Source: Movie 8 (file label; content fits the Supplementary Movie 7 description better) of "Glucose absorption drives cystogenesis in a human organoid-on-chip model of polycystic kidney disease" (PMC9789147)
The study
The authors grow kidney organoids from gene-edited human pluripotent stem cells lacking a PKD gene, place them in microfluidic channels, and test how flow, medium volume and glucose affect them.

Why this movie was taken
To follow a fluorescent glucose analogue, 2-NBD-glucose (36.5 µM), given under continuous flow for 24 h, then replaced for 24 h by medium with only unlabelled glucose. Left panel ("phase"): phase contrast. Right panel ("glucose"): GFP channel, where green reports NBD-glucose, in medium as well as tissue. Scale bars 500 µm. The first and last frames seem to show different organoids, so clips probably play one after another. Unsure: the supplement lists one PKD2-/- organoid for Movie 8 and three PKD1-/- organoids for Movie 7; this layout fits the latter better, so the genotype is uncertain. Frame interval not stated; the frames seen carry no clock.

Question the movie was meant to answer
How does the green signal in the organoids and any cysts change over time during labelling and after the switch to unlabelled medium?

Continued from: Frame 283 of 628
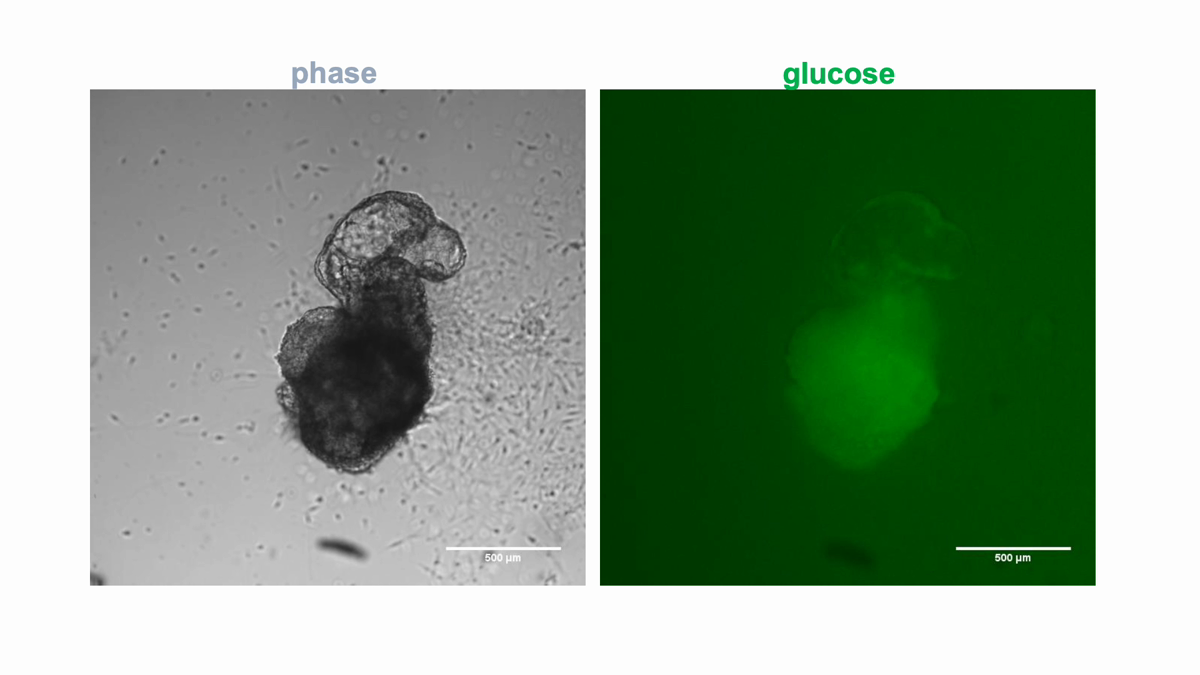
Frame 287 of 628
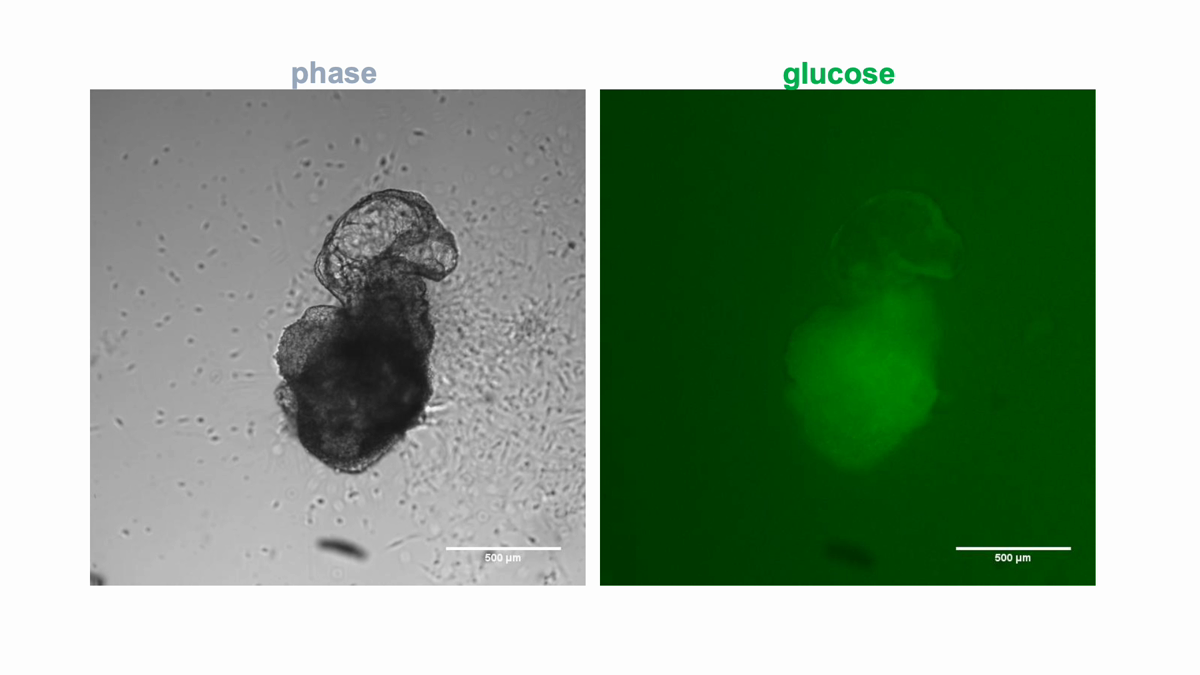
The organoid's side vesicle folds back against the cystic lobe while the larger chamber stays open. The vesicle loses its rounded profile, its free edge draws inward and its clear area shrinks. The main chamber keeps its height, and its clear interior reaches slightly further toward the vesicle. The lobe's total profile hardly changes, which fits fluid passing between connected compartments, or the floppy lobe rolling under flow, better than a large leak to the outside.

NBD-glucose in the strand along the vesicle's lower wall becomes a little brighter and sharper, as expected if slack epithelium folds and stacks labelled cells, rather than taking up more tracer. The core stays bright against unchanged medium and the lumens remain near medium level, so the unlabelled medium has still not visibly reached the tissue. The main body and its spindle-shaped outgrowth hold position, so the movement is confined to the thin-walled lobe.

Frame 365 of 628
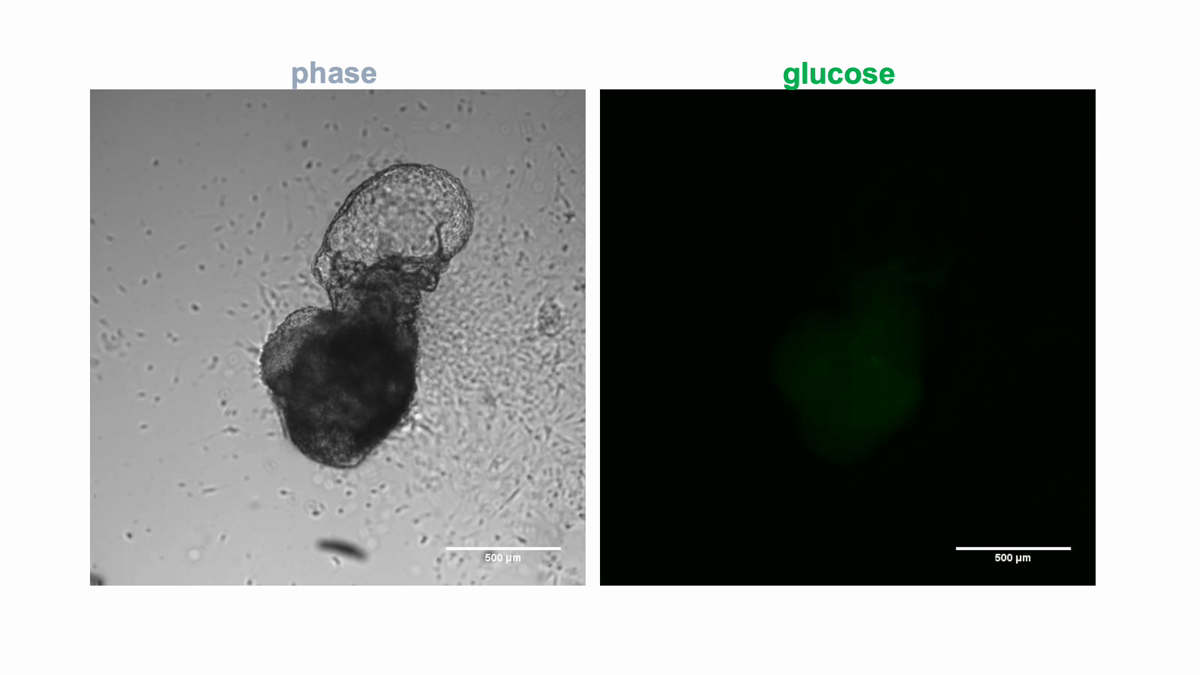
The organoid is losing NBD-glucose now that unlabelled medium has arrived, and the order of clearance separates medium, cyst and tissue. The medium darkens first and steeply. The cyst interior follows with a lag: part-way through the clearance it is about three times as bright as the medium beside it, then fades to a faint trace. Its centre is brighter than its upper rim, the reverse of what a labelled wall around an empty lumen would give, so tracer was probably dissolved in the luminal fluid, hidden until now by the bright medium. The cyst therefore had taken in NBD-glucose and gives it up quickly, helped by dilution as it swells, although some glow spills from the tissue below. The core loses signal more slowly still, halving roughly every 45 frames against about 4 for the medium, which suggests tracer held inside cells, some perhaps phosphorylated. Export through GLUTs, breakdown of the analogue or bleaching could explain that slow loss.

The side vesicle's fold smooths into a single dome, so it was probably an infolded pouch or connected compartment rather than a separate cyst. The lobe's profile grows steadily, from about 0.23 to 0.41 mm², starting just before the medium clears and continuing after it, as expected if unlabelled glucose or ion transport still draws water in. At the end it loses about a fifth of that area quickly and its base wrinkles, hinting at another leak.

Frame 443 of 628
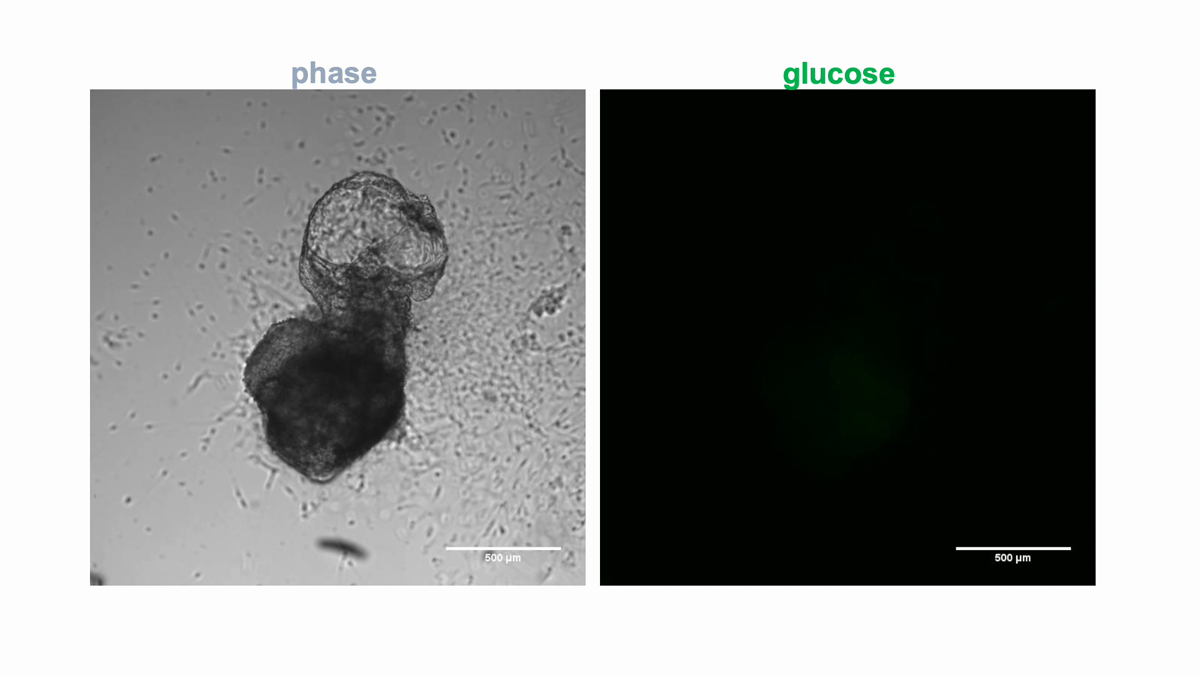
The organoid's cyst cycles through filling and partial emptying while the core loses most of its remaining NBD-glucose. The dome slackens and folds, rounds up again by mid-interval, drops quickly into a wrinkled two-pouch shape, then regains height by the end. Repeated recovery shows that the epithelium still holds fluid and probably keeps drawing it in without labelled sugar. The pattern fits steady inflow with intermittent leaks that reseal, although tilting of the floppy lobe contributes and no breach is visible. The side pouch balloons from the right flank while the dome is refilling, then stands apart across a fold once the lobe has dropped, so it inflates with the main chamber and is more likely a connected, folded part of the same wall than a separate cyst.

Tracer fades gradually, leaving only a weak patch on one side of the core, and refilled lumens stay almost dark. Most of the analogue was therefore not permanently retained as fluorescence; export, breakdown or bleaching could remove it.

The core creeps slightly away from the cyst, and more spindle-shaped cells fringe its lower margin, probably stroma migrating out and pulling on the tissue.

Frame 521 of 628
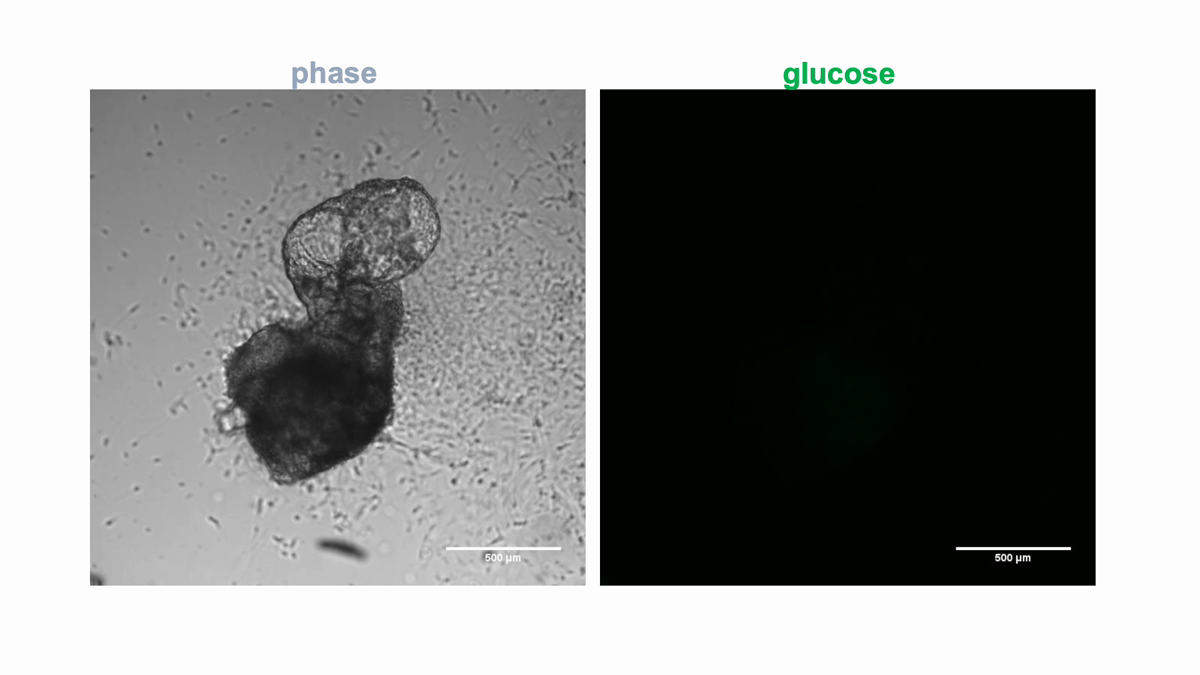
The organoid's cyst completes another fill-and-empty cycle, now with almost no NBD-glucose left in the tissue. The dome enlarges over roughly the first half of the interval, and its side fold smooths out until one taut chamber remains, so the side pouch is clearly an infolding of the same wall. It then drops abruptly to a small, crumpled lobe and rounds up again as two bulges divided by a crease. Slow filling followed by sudden loss fits steady solute-driven inflow that stretches the epithelium until it leaks, then reseals. No breach is visible, and tilt may add to the drop, but the shrinkage looks too large for tilt alone.

A small, clear, thin-walled blister appears on the core's flank late in filling and enlarges slightly. It may be a new tubule dilating, or a bleb or attached debris.

The core's tracer fades nearly to background, so little fluorescent analogue is durably trapped. The cyst stays dark through refilling, so this swelling does not depend on visible tracer accumulation.

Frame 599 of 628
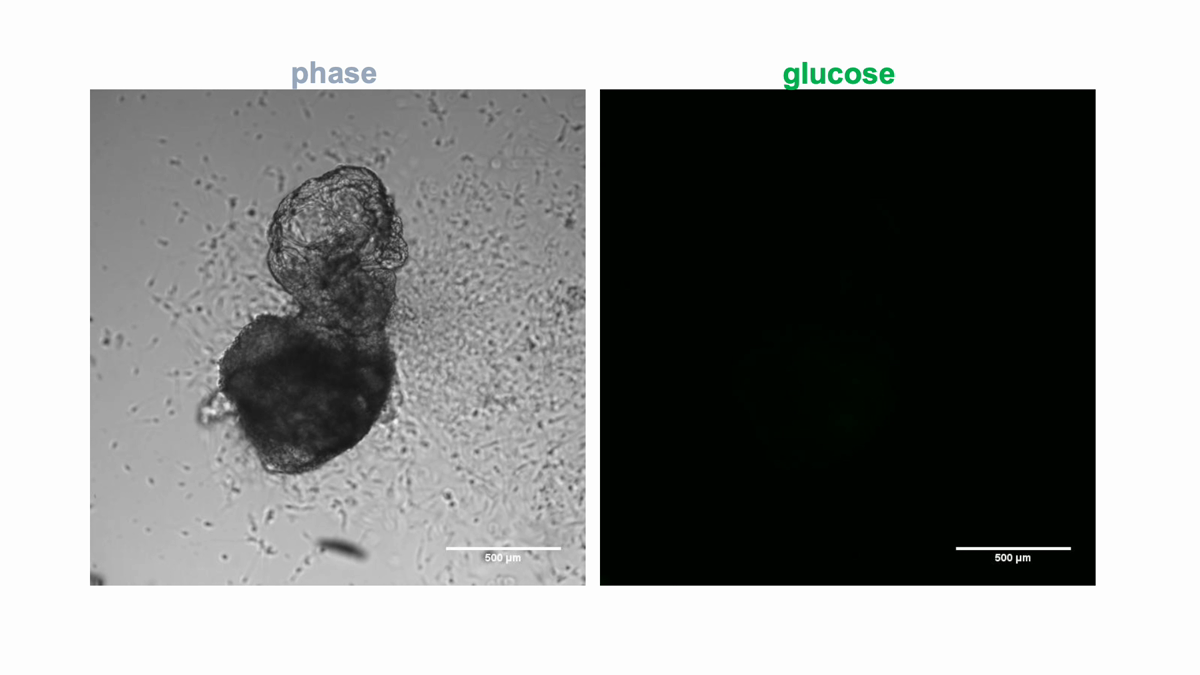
The organoid's cyst empties in a series of abrupt partial drops, each followed by slower refilling, with essentially no NBD-glucose left to follow. Three times in the first half the lobe fills gradually and then loses roughly 10-20% of its profile between two successive images. It recovers only partly each time, so the two-bulged lobe is whittled down to a small, crumpled sac. It then re-inflates into one taut, upright dome, drops by about a fifth in a single step, and is growing again by the end, still with a wrinkled wall. This sawtooth supports slow, solute-driven inflow relieved by sudden leaks that reseal, a cycle known from regenerating Hydra spheroids, which inflate osmotically until the tissue ruptures [PMC8664257]. No breach is visible here, and because the lobe also swings upright, tilt distorts its apparent size.

A small vesicle is exposed at the cyst's right base when the lobe first drops, and it persists beside the taut dome. A similar knob showed there in earlier slack phases, so it was probably hidden rather than newly formed; whether it connects with the main chamber is not visible.

The core's last trace of tracer weakens slightly further, so washout is nearly complete.

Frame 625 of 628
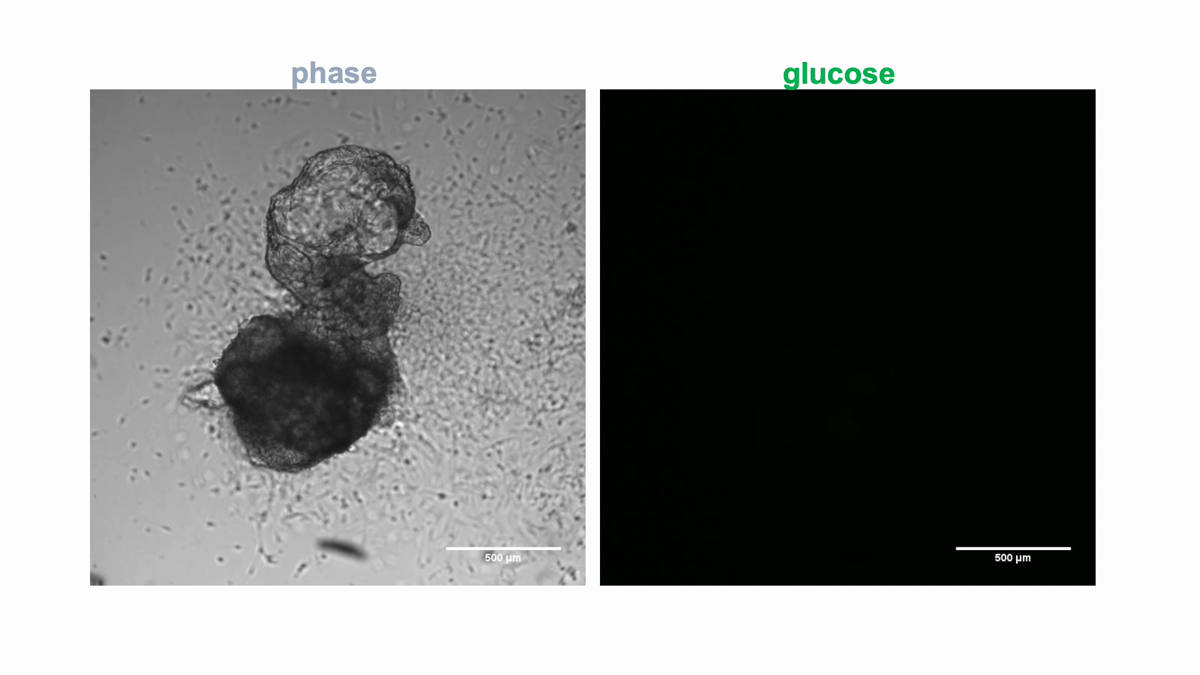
The organoid's cyst keeps filling through this stretch and ends broader and taller than it began. Its top dips slightly at first and its right flank wrinkles, but the lobe's profile grows throughout, by about a quarter in all, so the dip is the lobe leaning rather than fluid loss. The clear chamber widens most in the later half. As the lobe leans away from the neck, a cleft opens and exposes a rounded bud of denser, uninflated tissue. The steady growth suggests net fluid entry, probably from continuing solute transport, and no abrupt drop interrupts it here.

The small side vesicle briefly widens, then rides up with the cyst wall and shrinks to a nub as the dome fills. It is therefore more likely a pouch of the same wall than a separate cyst. The blister on the core's flank becomes narrower and more angular, as if slackening.

The core's NBD-glucose trace stays barely above background and the refilled lumen stays dark. The organoid has thus lost nearly all visible tracer yet can still inflate its cyst, so visible tracer retention and swelling are separable.

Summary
This kidney organoid, most likely PKD2-/- and built from nephron-like tubules and stroma, takes up NBD-glucose, and one lobe swells into a cyst. Through frame 9 the tissue is compact and almost dark. By frame 35 labelled medium has arrived and parts of the tissue exceed it. The core lags, then brightens by frame 117 and nears a plateau by frame 279, so cells probably concentrate or trap the analogue. From about frame 90 the upper lobe inflates, reaching about 500 µm across before frame 195, probably because solute transport draws in water. It drops briefly near frame 179, refills, and partly collapses after frame 231. From about frame 299 the medium clears; the cyst interior follows with a lag, and the core fades slowest, almost to background by frame 521. The cyst keeps filling slowly and emptying abruptly, and is still filling at frame 625 without visible tracer. Swelling stays in the thin-walled lobe, while stromal cells spread beside the organoid and probably anchor it.

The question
The movie answers this largely. Tissue signal rises above the labelled medium (frames 35–117), nears a plateau (273–287), drops when the medium clears (by 365), then fades nearly to background (443–625). The cyst interior stays close to medium level during labelling. After the switch it outlasts the medium: at frames 317–321 it is nearly three times as bright as the medium beside it, and brighter at its centre than at its upper rim, so the lumen probably held tracer. That signal is almost gone by frame 365. The medium halves in about 4 frames, the cyst's excess in about 12 and the core's in about 45. If the two 24 h phases fill the movie evenly, these are roughly 20 min, 1 h and 3–4 h. Durable fluorescent retention is therefore small. A companion movie (Movie 7, three PKD1-/- organoids) shows the same behaviour: large cysts are darker than the medium during labelling, then outlast it after the switch. Out-of-focus light limits exact luminal concentrations, swelling dilutes the lumen, and bleaching or breakdown could mimic export. One organoid is followed throughout, with an unchanged dark object in the field, and phase imaging stops and resumes as listed for the PKD2-/- organoid. This movie has no isogenic control; in companion Movie 1 a control organoid under flow hardly changes outline over about 4.5 h while a PKD2-/- cyst expands, but without tracer.

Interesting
1. The cyst repeatedly fills slowly and empties abruptly (frames 177–625). In phase contrast, single drops near frames 525, 543, 559 and 589 each take about 10–20% of the lobe's profile between successive images, and a larger one halves it over frames 483–495. Steady inflow with leaks that reseal is the likeliest cause; reabsorption would not be this abrupt, though tilt contributes. I am confident of the sawtooth, less so of its cause. Confocal volume imaging with a membrane-impermeant dye in the medium or injected into the lumen would test for leaks.

2. The core fills late, then holds tracer longer than the cyst (frames 39–365). Slow diffusion, deeper tubules with strong transport, trapping in cells or simple thickness could explain it. I am fairly sure of the order of filling and clearance, not of its cause. Optical sections, SGLT and GLUT inhibitors, and a non-transported fluorescent control of similar size would separate these.

3. Only one lobe makes a large cyst, although the whole organoid shares the mutation and medium (frames 117–625). Segment identity, wall stiffness or outward-facing apical membrane may decide which tubules swell. The local restriction is clear; the reason is a guess. Staining for segment and polarity markers, and comparing isogenic controls, SGLT inhibition and CFTR inhibition, would test it.

